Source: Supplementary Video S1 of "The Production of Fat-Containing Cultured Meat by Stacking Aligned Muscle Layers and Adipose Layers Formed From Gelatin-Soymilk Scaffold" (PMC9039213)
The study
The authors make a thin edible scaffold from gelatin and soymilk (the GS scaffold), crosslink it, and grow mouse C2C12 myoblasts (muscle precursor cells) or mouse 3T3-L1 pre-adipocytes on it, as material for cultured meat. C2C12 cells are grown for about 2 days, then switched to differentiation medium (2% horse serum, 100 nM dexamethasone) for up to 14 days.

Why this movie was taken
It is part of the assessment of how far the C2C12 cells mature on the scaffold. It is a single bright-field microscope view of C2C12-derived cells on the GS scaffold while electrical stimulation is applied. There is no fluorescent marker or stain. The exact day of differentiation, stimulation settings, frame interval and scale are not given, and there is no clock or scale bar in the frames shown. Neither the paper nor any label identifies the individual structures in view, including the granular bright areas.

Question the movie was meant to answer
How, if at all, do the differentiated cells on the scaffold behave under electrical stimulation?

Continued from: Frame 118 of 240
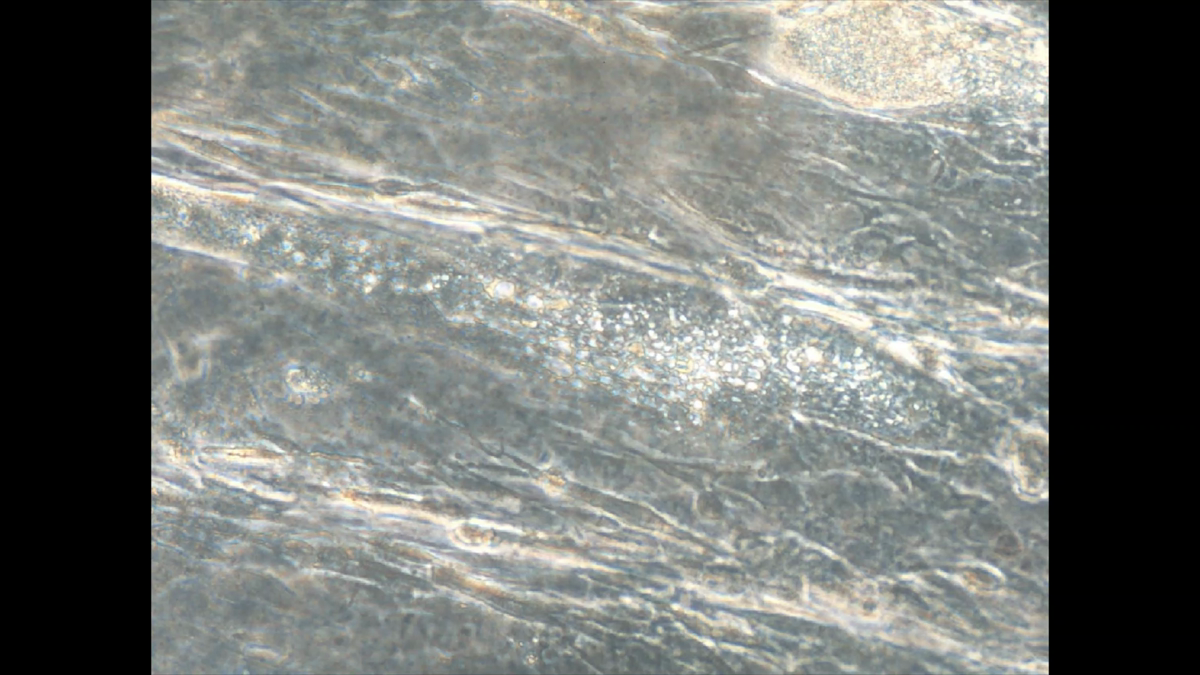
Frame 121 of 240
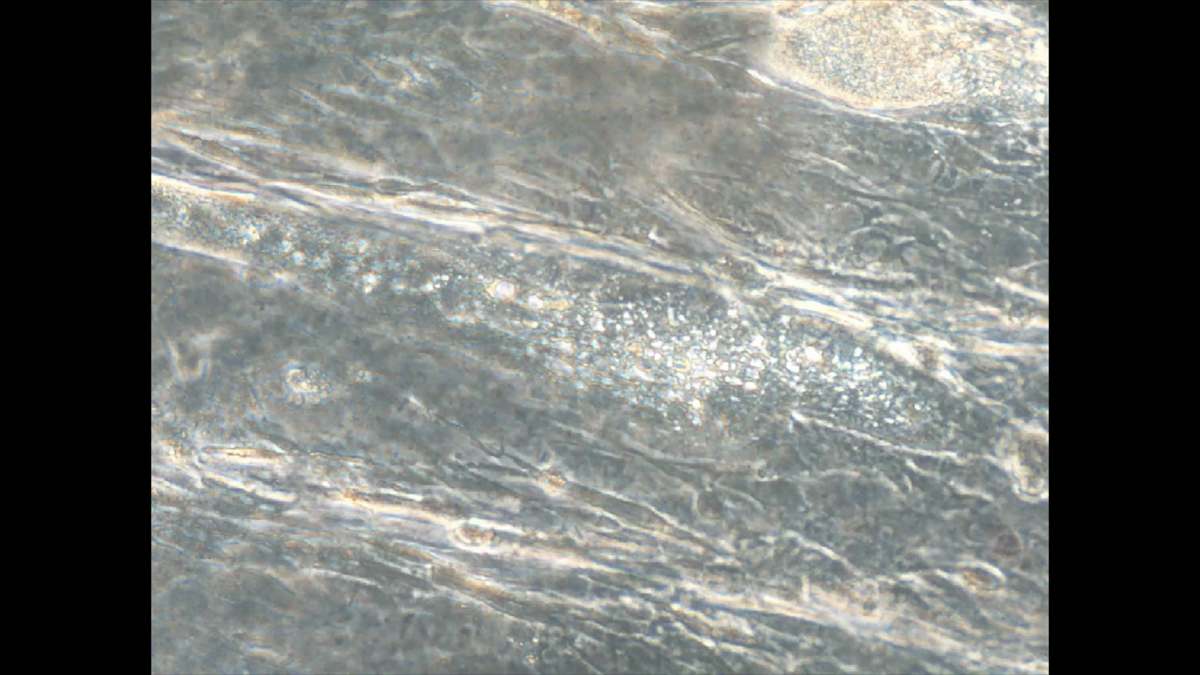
The front directed at the tip is dying out, while the one in the crowded middle continues. Granules near the tip spring back outward by about a third of a granule's width in three frames, so that end of the body is relaxing. In the middle, granules just passed by the front have returned to their starting places, and the ones ahead of it are at about their furthest, a little more than a granule's width toward it.

The tip front has nowhere left to go: it has run into the thin, anchored end, where few sarcomeres or a stiff attachment would stop it. The other front still has cytoplasm ahead, and that cytoplasm is stretched by up to 8% before its own turn to contract.

Stretch ahead and recovery behind, moving as one pattern, are hard to explain by image noise or settling granules. The surrounding bands below remain still.

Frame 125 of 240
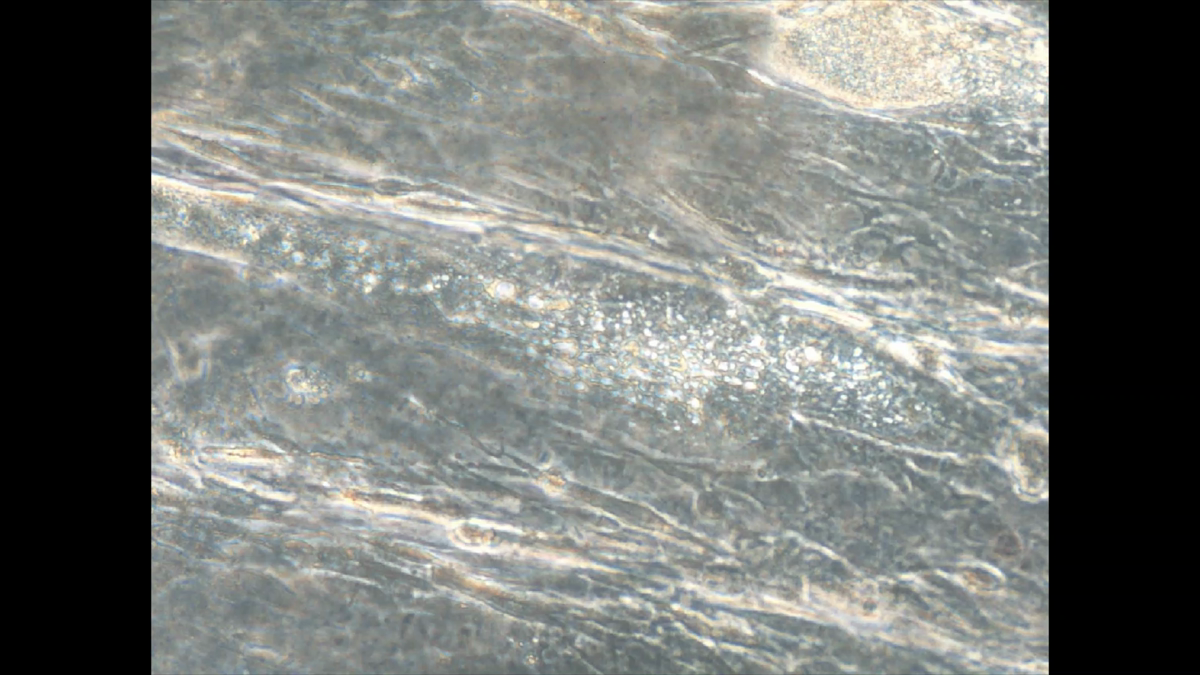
The contraction front advances through the crowded middle by several granule widths in four frames, about one granule's width per frame. Granules behind it swing back past their starting places, those at it reverse direction, and those just ahead, toward the narrow end, are still being drawn in. The tapered end has almost regained its resting shape.

The front moves much further than any single granule does, so activation is being passed along the cell and material is not streaming. In frog β-ryanodine-receptor myotubes treated with caffeine, calcium waves run at about 15–72 µm/s (PMC2902508), and a similar calcium wave is a plausible carrier here, although with no scale or clock the speeds cannot be compared.

Granules that return in order must be held in a cytoskeleton coupled to the sarcomeres, because loosely floating vesicles would not keep their spacing.

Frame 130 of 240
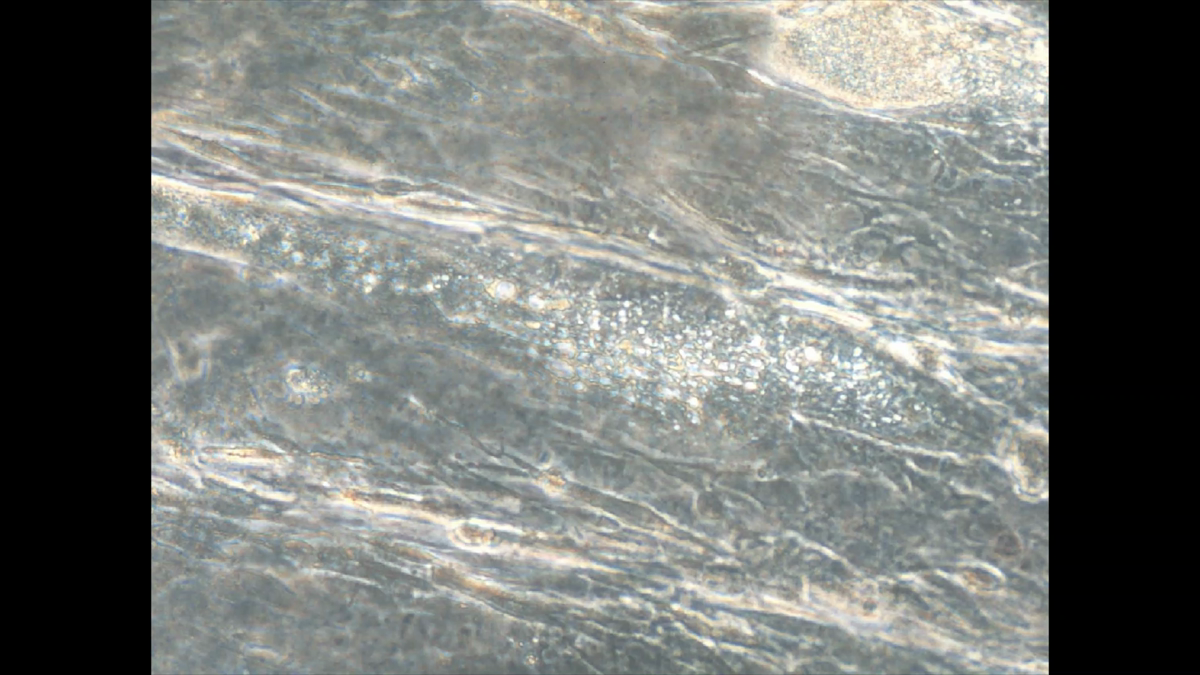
The contraction wave goes on through the crowded middle. Granules in the part it has just passed reverse from a pull toward the tapered end to a slight pull the other way, so each one traces the same course: toward the oncoming front, then after it. The shortened zone itself is narrow, about 10% shorter than at rest, with relaxed and slightly stretched cytoplasm on both sides.

At the opposite end, the narrow end is now near its greatest outward displacement, about one granule's width. It has been drawn out slowly and steadily, so a second, weaker zone of tension probably lies at or beyond the edge of the field. The strands running alongside it are tugged by roughly a quarter of a granule's width.

The cytoplasm between the approaching front and that second zone is therefore being stretched from both ends. The lower bands still do not move, so neither zone's force reaches them.

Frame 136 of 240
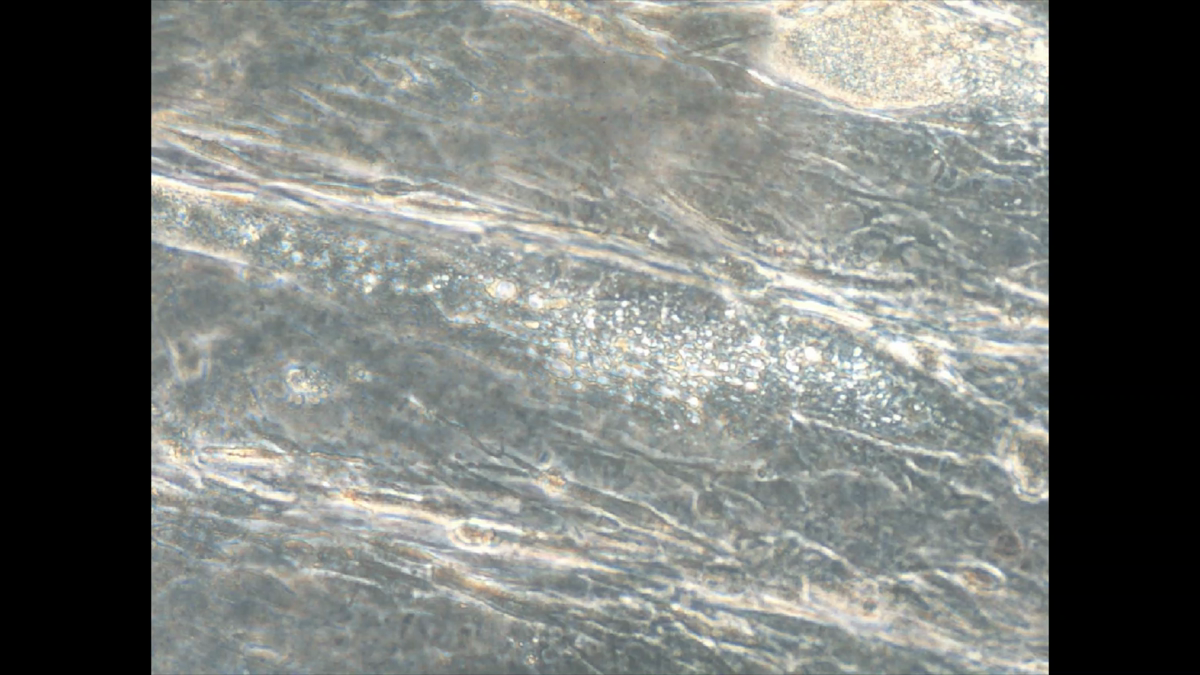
The contraction wave nears the far side of the crowded middle, where local shortening again reaches about 11%. Granules there slide back by more than half a granule's width within six frames, and those behind them are pulled after the front by a similar amount beyond rest. The wave has therefore crossed the crowded middle with little loss of strength.

A contraction passed on passively from the first segment should have weakened with distance. One that keeps its strength is more likely regenerated at each step, as in calcium-induced calcium release, with each segment adding force from its own sarcomeres. The dense granules do not prevent this, so granule-packed cytoplasm can still hold working contractile machinery.

The narrow end stays pulled outward and the stretch between it and the front persists. No other band joins in, and there is still only one wave, with no rhythm to compare with pulses.

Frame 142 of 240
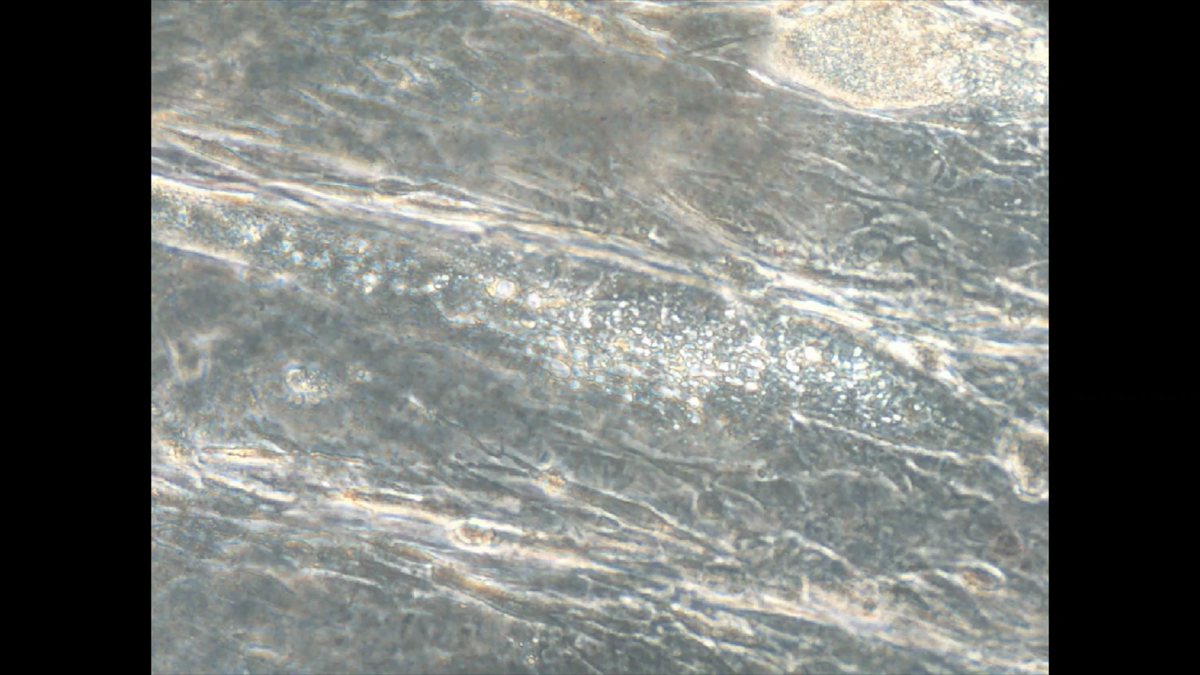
The contraction wave reaches the edge of the crowded middle, where the body narrows. Granules there reverse and slide back by about half a granule's width, while the part of the body first crossed by the wave is nearly at rest. The shortening at the front is a little weaker than before.

The narrow end is just starting to give way: after a long, slow outward pull, granules nearest the edge of the field begin to return. The zone that was pulling them is probably relaxing, with elastic recoil drawing the stretched cytoplasm back. The cytoplasm between is at about its greatest stretch, several percent longer than at rest, which stores the energy for that recoil.

The finely granular mass beside the upper bands and the cells below stay still, so the activity remains confined to this one body and the strands touching it.

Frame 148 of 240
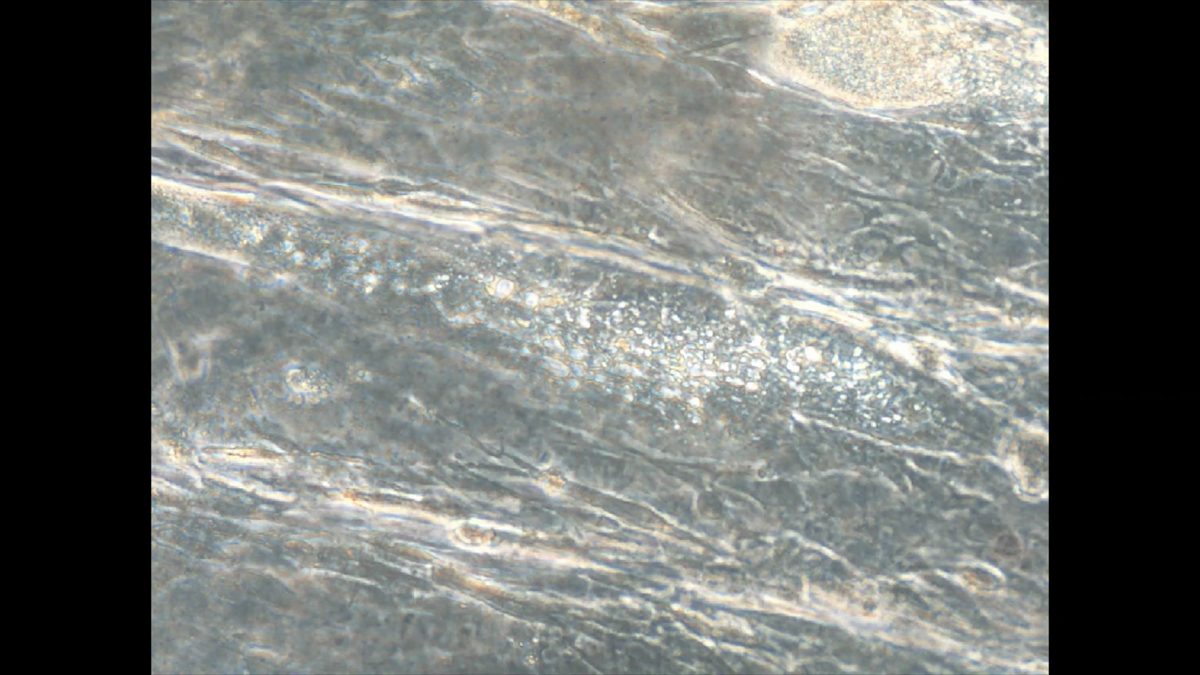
Two things happen in the narrower part at once. The main contraction front enters it from the crowded middle, and the large bright granule ahead of it stops being pulled forward and starts back. At the other end, the outward pull near the edge of the field is released quickly: granules there recover a large part of their displacement in six frames.

As that edge lets go, a small zone of shortening, about 5%, appears just inward of it. The tension that built up slowly there may now be turning into a second, weaker wave running inward. Recoil of stretched cytoplasm would also move granules this way, but recoil alone should not shorten a segment below its resting length.

The separate granular cluster below and the lower bands stay still. The two active zones are far apart along the same cell, so activation can start at more than one site, which again is unlike a single field-wide trigger.

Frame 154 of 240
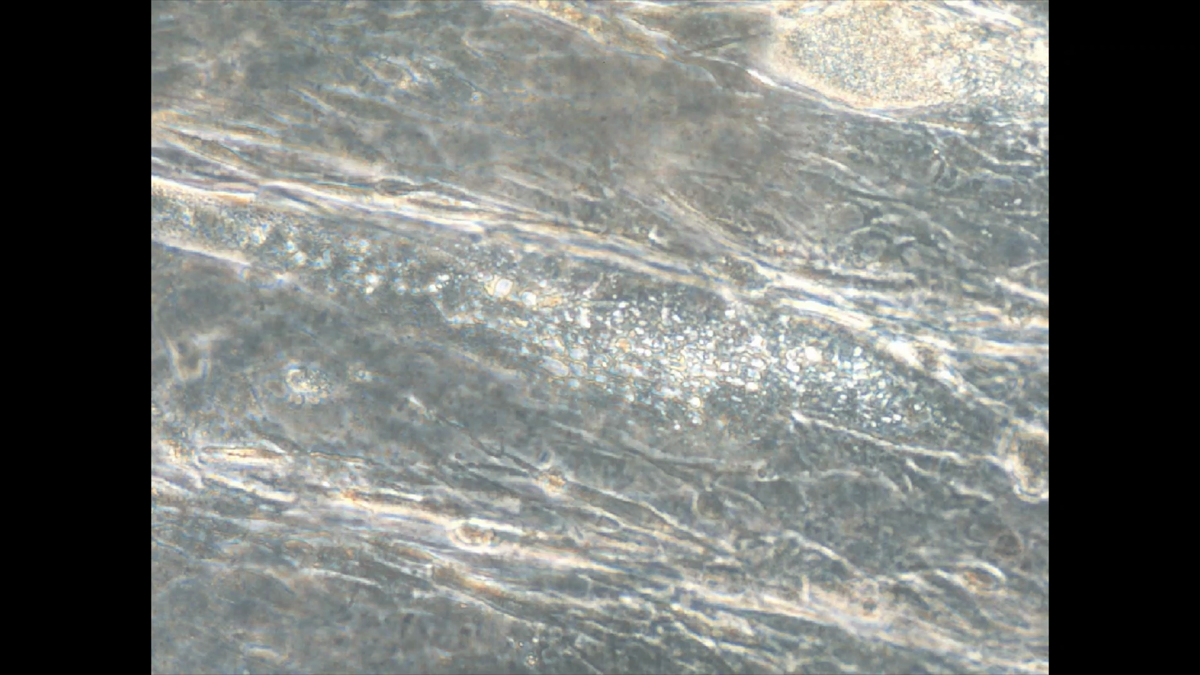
The narrow end recoils toward its starting position. Granules nearest the field's edge are almost back after having been drawn outward, and those further in have recovered about half of their displacement. The small second zone of shortening moves inward along with this return and is weakening. From the other side, the main contraction front continues slowly past the start of the narrow part, and the large granule there is carried back toward its resting place.

The main front is both weaker, about 6% shortening, and slower than it was in the crowded middle. Fewer sarcomeres, sparser release sites or the stretch already imposed on this segment could explain that, and the movie does not separate them.

The strands alongside the narrow end relax together with it, which shows that their earlier shift was a passive tug. The separate cluster below does not move.

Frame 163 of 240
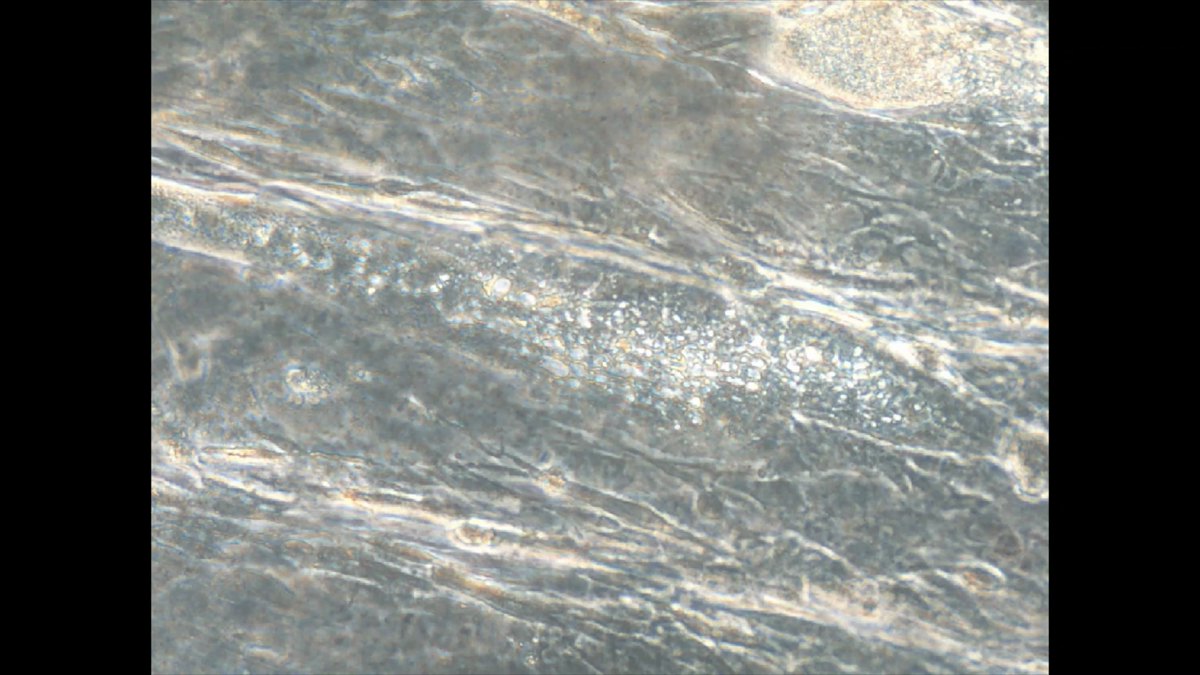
The contraction wave now passes through the narrow end itself. The arced granule chains move toward the crowded middle while the large bright granule moves toward them, so the stretch between them shortens by about 5%. Granules nearer the edge of the field finish their recoil and overshoot slightly inward, and the second, weaker zone of shortening there has faded.

The opposed movements matter, because drift, tilt or a focus change would shift both groups the same way. This is the same sequence already seen further along the body, arriving later and weaker, so one wave has crossed most of the visible cell.

The strands alongside and the separate granular cluster below keep their places. The simplest reading is a slow, regenerative contraction wave, probably carried by calcium release, that is losing strength as it goes. Stimulation could have started it, but no pulse is marked and the wave needs none to continue.

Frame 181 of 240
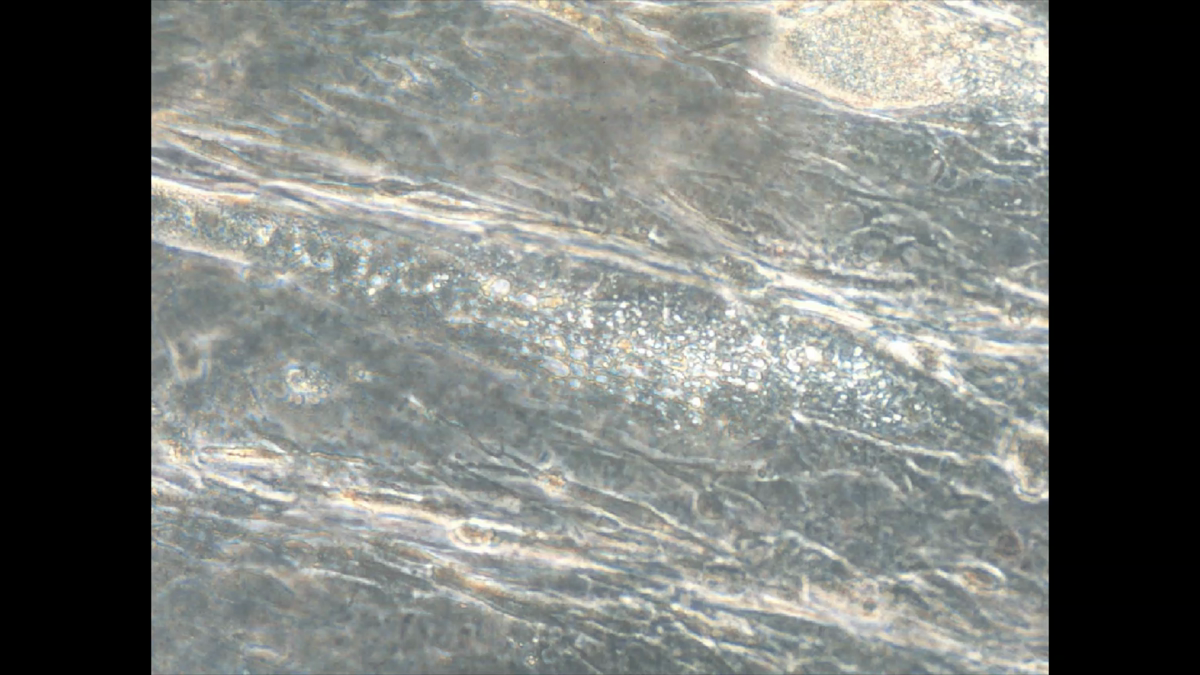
The contraction wave moves slowly on through the arced granule chains, and each part relaxes after it has passed. The chains, which had been drawn toward the crowded middle by about half a granule's width, swing back, and the granules beyond them are now the ones pulled toward the front. Shortening is still about 5–6%, roughly half of its strength at the start.

The return of the chains is the relaxation expected when calcium is cleared and cross-bridges detach. The crowded middle, further behind, is slowly settling from a small pull in the wave's direction back to rest.

The slowing and weakening suggest the wave is nearing the end of its run, perhaps because release sites are sparser or because the second zone has recently been active here and is refractory. The strands alongside have returned to their places, and the bands below stay still.

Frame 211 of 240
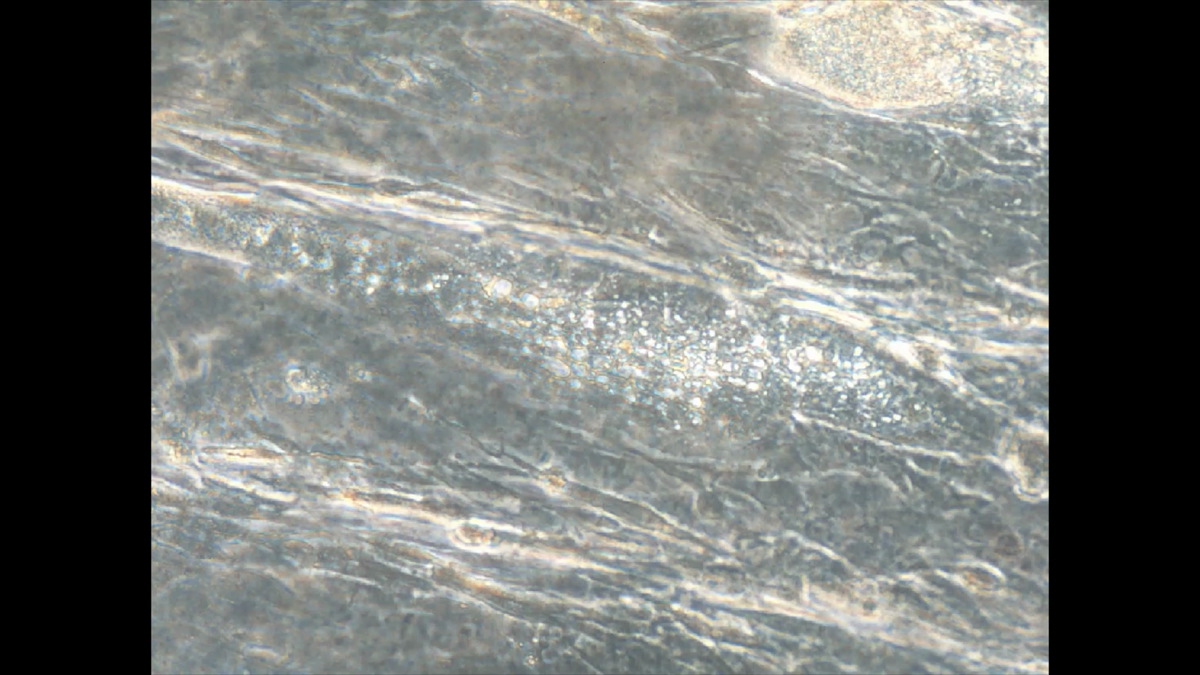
The wave dies out in the narrow end and the body returns to rest. Early in the interval a faint shortening of a few percent passes just beyond the arced chains and goes no further. After that the granules all drift back, ending within a small fraction of a granule's width of where they began.

Full recovery of position along the whole body is what elastic recoil after a contraction should give, and it excludes lasting settling of the granules or tearing of the cytoskeleton. The slow last part of the return probably reflects viscous cytoplasm and residual cross-bridge tension.

The wave stopped between its own track and the region where the weaker second zone had been active. Two waves that meet normally cancel, since each leaves refractory cytoplasm behind it; that could apply here, although simple fading with distance fits as well. The neighbours are at rest and no new contraction starts.

